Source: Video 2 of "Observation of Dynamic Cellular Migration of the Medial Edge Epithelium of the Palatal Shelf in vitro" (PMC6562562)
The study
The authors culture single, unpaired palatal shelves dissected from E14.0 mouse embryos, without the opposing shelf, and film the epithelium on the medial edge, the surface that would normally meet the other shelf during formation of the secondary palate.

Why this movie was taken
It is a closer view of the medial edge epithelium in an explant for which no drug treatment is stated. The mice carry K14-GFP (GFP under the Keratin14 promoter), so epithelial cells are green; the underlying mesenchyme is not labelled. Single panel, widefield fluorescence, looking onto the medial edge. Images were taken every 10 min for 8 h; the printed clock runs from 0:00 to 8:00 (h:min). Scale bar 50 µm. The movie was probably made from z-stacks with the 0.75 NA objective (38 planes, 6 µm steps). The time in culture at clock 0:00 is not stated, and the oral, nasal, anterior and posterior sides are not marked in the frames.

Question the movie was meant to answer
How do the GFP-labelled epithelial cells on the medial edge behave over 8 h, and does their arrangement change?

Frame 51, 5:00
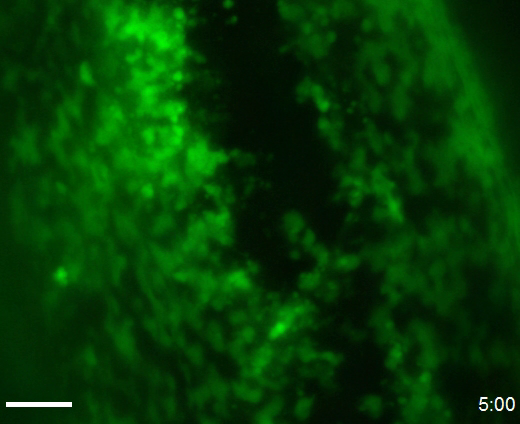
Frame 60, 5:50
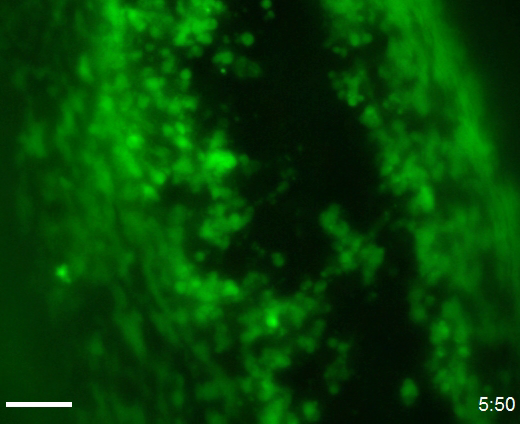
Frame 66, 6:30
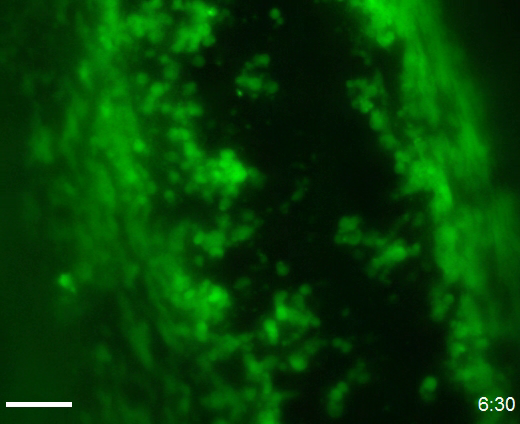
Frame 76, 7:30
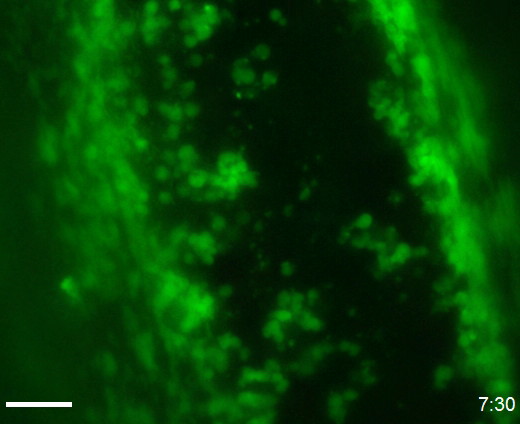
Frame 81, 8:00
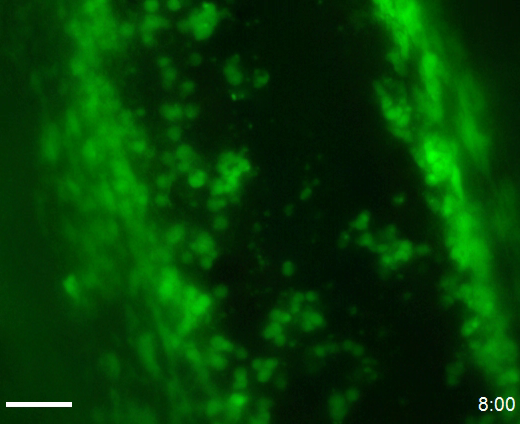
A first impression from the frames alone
Everything in the tract, including debris, shifts toward the far side by an amount that grows with its position: the mesenchymal surface itself may be stretching or bulging. Seen, by rough eye estimates on the contact sheet from 5:40 to 7:10: the bright body on the outer flank moves about 5 µm, the heap-edge cluster 10-15 µm, small GFP beads in mid-tract 20-25 µm, the stranded island about 30 µm and the nearby far edge about 45 µm, all in the same direction. The beads then nearly stop, as the far edge slows. Established: cell fragments cannot crawl. Inference: a graded field shared by cells and debris suggests that the underlying surface is stretching, bulging or rotating and carries the epithelium. The notes mostly weighed contraction, crawling and towing within the epithelium. The island's advance and stall could then be substrate motion. Rounded heap cells that barely move fit the low-displacement end.

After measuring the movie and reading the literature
Shed debris moves with retreating palate epithelium
In one cultured mouse palatal shelf, all 23 tracked specks of debris in the gap left by retreating epithelium moved the same way as the retreating cell edge, 8 of them almost as far, so some of what looks like cell migration there may be cells carried along by something beneath or attached to them.

The tests that would decide this, labelled mesenchyme and surface height, cannot be run on the released movies, and the effect is not clearly repeated in the paper's other two films. What follows concerns one explant.

The medial edge epithelium tears open and a dark tract widens. The paper calls the outward motion active migration. The first reader noticed that GFP-bright specks in the bare tract move too, and proposed a stretching or bulging surface.

After removing duplicated frames, the core observation holds: between 5:40 and 7:10, 23 of 23 specks outside cell clusters moved toward the far side, by 6-25 µm (median 16), and neighbours moved alike. The edge moved 25 µm and the island 19-24 µm, less than the reader estimated. Some beads had covered about 50 µm since 4:20.

The stated gradient does not hold. Displacement depends weakly on position across the tract (p=0.16); specks beside the lower-left heap lag, and the right flank stays put. Nor does the middle stretch: over three hours five trail beads, the island and the far edge kept their spacing within about 6 µm while moving together. Sliding describes this better than stretching.

Several results limit the claim. Only 8 of 23 specks kept at least three quarters of the edge's pace. The island moved 8 µm more than its nearest beads predict. Step-by-step agreement with the edge (19 of 23 above 0.7) is partly common slowing; detrended, the median is 0.44. When the specks stop after 7:10, the edge still advances a few µm and some island cells pull together. Cells therefore probably both crawl and are carried.

What carries the specks is untested. It may be exposed mesenchyme or leftover matrix. It may also be a film or tethers tied to the edge: beads near a visible line moved more (19 µm) than those off it (12 µm), though all ten of the latter moved too. Rolling of the explant may add, but does not explain a still left half beside a 37 µm shift at 4:00-5:40.

With the ROCK inhibitor, debris is almost still, but so are the edges. The wide untreated movie shows at most a few µm of shared interior motion and is coarse.

The paper mentions a mesenchymal push from Ki67 staining and plots no surface reference. Kim 2015 tracked mesenchyme in paired shelves and found it less directed. What is left as new is modest: in this explant, debris shows that part of the apparent migration needs a surface reference.

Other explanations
1. Debris attached to the retreating edge through tethers or an unlabelled film (basal lamina, periderm, K14-low cells), about 30%. For: beads on or near the visible line move more (13 beads, median 19.4 µm) than beads off it (10 beads, 12.4 µm); a thin strand is visible at 5:40. Against: all 10 off-line beads also move 6-25 µm, and the trail does not lengthen.
2. Rigid rolling or tilting of the explant, about 15% as main cause, likely as a contributor. For: block-like mid-tract motion, near-zero x motion at the right flank, right flank brightening 55 to 91 grey levels, left flank +7.6 µm. Against: at 4:00-5:40 the left half is still beside +37 µm across the gap.
3. Stage drift: not the cause of dx (left flank +8, beads +21, right flank -4 µm), but present in dy.
4. Independent crawling of island and edge over a wholly fixed surface, about 5%: needs all 23 debris spots to move the same way for another reason. A mixture of crawling and carrying is fully compatible with the data.
5. Tracking error or repeated frames: frames de-duplicated, tracks checked forward and backward, and the same tracker gives near-zero debris motion at 7:10-8:00.

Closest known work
Nearest opened: PMC6562562 itself - same movie, names a possible mesenchymal push, but reads the motion as active migration; left as new is the debris measurement in one explant.
PMC4388528, Kim 2015 (opened, passages): tracked both epithelium and mesenchyme in paired fusing shelves; mesenchyme moved less directedly and neighbouring mesenchymal cells did not separate. This counts against mesenchymal stretch there and agrees with no mid-tract stretch here; it does not address lateral carrying in an unpaired shelf.
PMC9188751, Teng 2022 (opened, passages): epithelial trails and islands stream during fusion; tracks compared with oral-epithelium reference cells; debris mentioned but not used as surface marker in passages read; warns that unpaired culture may alter epithelial loss.
PMC5013070, Chiquet 2016 (opened, passages): mesenchymal remodelling and medial bulging in shelf elevation, fixed tissue, earlier event.
PMC13260368 (abstract only): Drosophila tissues moving together through a shared matrix. PMC4799373 (abstract only): whole-tissue contractile deformation in engineered gap closure.

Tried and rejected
Gradient growing with x: not significant over the window, and it reverses at the right flank. Mid-tract stretch: absent. My earlier idea that bead paths fan out like a lengthening tether: dropped, since the spread does not grow after 4:50. Predicting the island from nearby beads: falls 8 µm short. Silhouette and sharpness measures: could not settle bulging. Video_1 as replicate: track scatter 4-6 µm. Video_3 as control: edges static. Templates on the merged lower nidus, right island half and low far edge lost lock and were discarded.

